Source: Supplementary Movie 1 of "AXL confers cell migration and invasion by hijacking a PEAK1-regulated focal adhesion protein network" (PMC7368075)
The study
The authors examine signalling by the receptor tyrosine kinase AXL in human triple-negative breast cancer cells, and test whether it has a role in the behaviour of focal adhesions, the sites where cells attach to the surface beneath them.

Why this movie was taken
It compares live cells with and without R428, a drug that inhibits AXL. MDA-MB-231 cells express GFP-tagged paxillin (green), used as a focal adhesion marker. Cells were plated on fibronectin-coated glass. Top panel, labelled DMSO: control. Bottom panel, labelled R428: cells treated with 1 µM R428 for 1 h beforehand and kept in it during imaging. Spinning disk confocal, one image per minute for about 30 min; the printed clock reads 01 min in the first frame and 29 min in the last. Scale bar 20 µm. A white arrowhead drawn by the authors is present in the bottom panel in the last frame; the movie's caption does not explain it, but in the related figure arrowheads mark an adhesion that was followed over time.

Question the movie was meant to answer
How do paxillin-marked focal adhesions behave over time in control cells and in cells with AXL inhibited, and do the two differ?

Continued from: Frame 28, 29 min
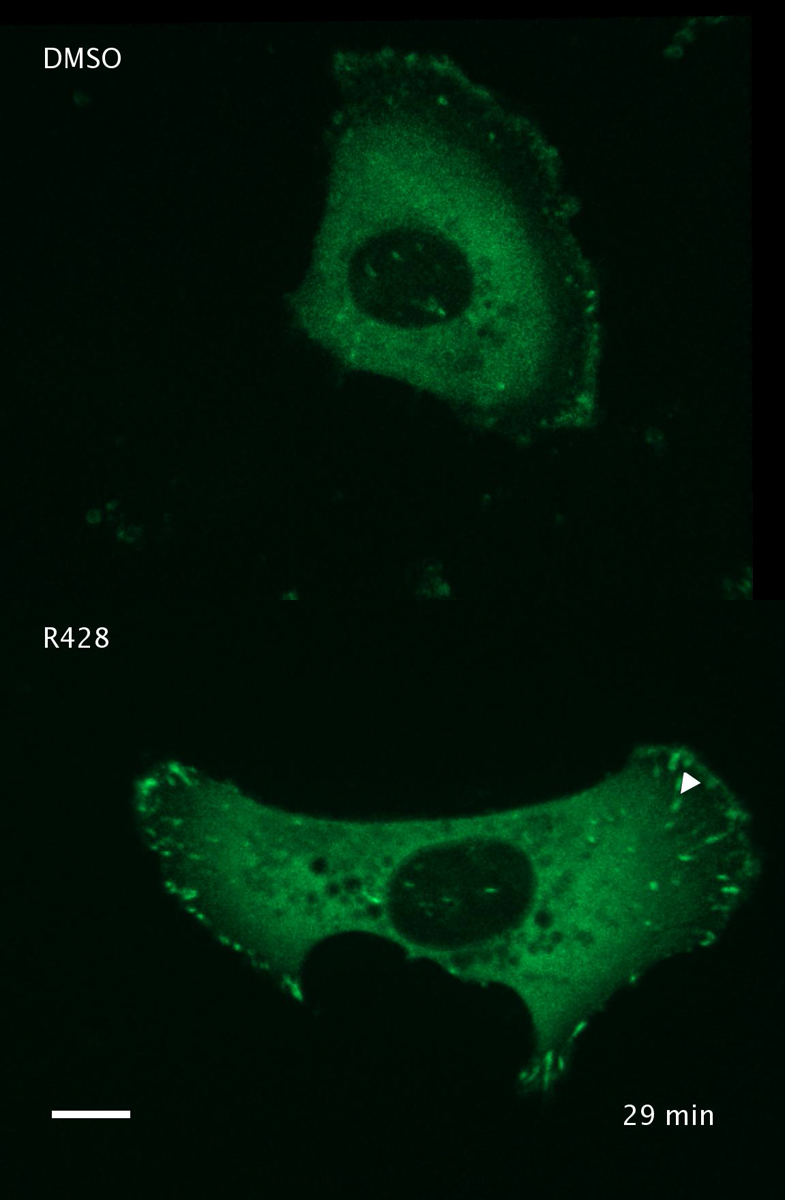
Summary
Integrins bound to fibronectin recruit paxillin and couple to actin. Protrusion seeds small adhesions, tension enlarges some, and disassembly frees the cell to move. The control cell recycled mostly small peripheral dots. Its flank filled in with a lamellipodium from 06 to 09 min, its rear narrowed and retracted between 11 and 22 min as the tail adhesions faded, and new protrusions spread along the flank from 20 min. By 29 min a lamellipodium covered the front and flank, and the nucleus had advanced roughly 19 µm over fixed adhesions.

The R428 cell stayed stretched between three corners bearing elongated plaques. It still built adhesions: one appeared at about 02 min, matured by 05 to 07 min and remained visible through 29 min. The lobe nearest the clock protruded and gained plaques at 14–18 min, while others thinned. The concave edge drew in throughout, a cusp on it released by 21 min, and the lower tip's plaques crowded together from 19 to 23 min. Its nucleus moves about 18 µm across the field, but all its anchored plaques share about 14 µm of shift, which is stage drift. Relative to them the nucleus moved about 10 µm, away from the lower tip.

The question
The movie answers this partly, and the two cells do differ. Of peripheral adhesions present in the first 14 min, about 9% in the control and 20–40% in the R428 cell, depending on the brightness cut-off, could be followed for 10 min; for 15 min, about 1% and 15–25%. R428 plaques were also somewhat longer (median about 2.5 against 2 µm). The control's front adhesion was marked for about 7 minutes. Its side-lobe mark spans 08 to 21 min, but no distinct dot is visible there at 11 min, so it may cover two adhesions. The R428 plaque marked from 02 to 29 min is one continuous object that falls to about half its peak contrast. The mark in the opposite lobe (04–20 min) moves outward relative to its neighbours, and no single plaque can be followed under it. Overall this fits slower disassembly when AXL is inhibited.

However, there is one cell per condition, no pre-drug view, the authors chose the marked adhesions, and the R428 cell is brighter, which makes its plaques easier to follow. Assembly continued. The R428 nucleus moved about half as far as the control's, but one cell each cannot show slower migration; in other work, losing AXL slowed migration of mesenchymal breast cancer cells and impaired its direction (PMC7016818).

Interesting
Paxillin dots and rods lie beneath the nucleus in both cells. One in the control is present at 01 min, becomes a rod at 14–18 min as the nucleus slides over it, and fades only after about 25 min, outlasting nearly all edge dots. They may be central or fibrillar adhesions with separate turnover control. I am moderately confident, as focus also changed. TIRF imaging with tensin and active β1-integrin labelling would test this.

Round, paxillin-free vacuoles are somewhat larger in the R428 cell from 01 min, but the control has small ones and a serum-starved, undrugged cell in the paper's companion movie also has them beside its nucleus. They are therefore not specific to R428; an off-target lysosomal effect of the drug is only a guess. LysoTracker or LAMP1 imaging, AXL knockdown and a drug-resistant AXL rescue would test it.

The R428 cell's lower tip gathers its spread row of plaques into a compact, inward-pointing cluster at 19–23 min, while the far-end plaque stays in place. Plaques may slide under tension or be replaced closer together. The plaque at the corner across the concave edge brightens and dims more than once (bright before 13 min, at 21–22 and at 29 min), so linking it to the cusp's release is weak. Photoactivated paxillin with a vinculin tension sensor would separate sliding from replacement.

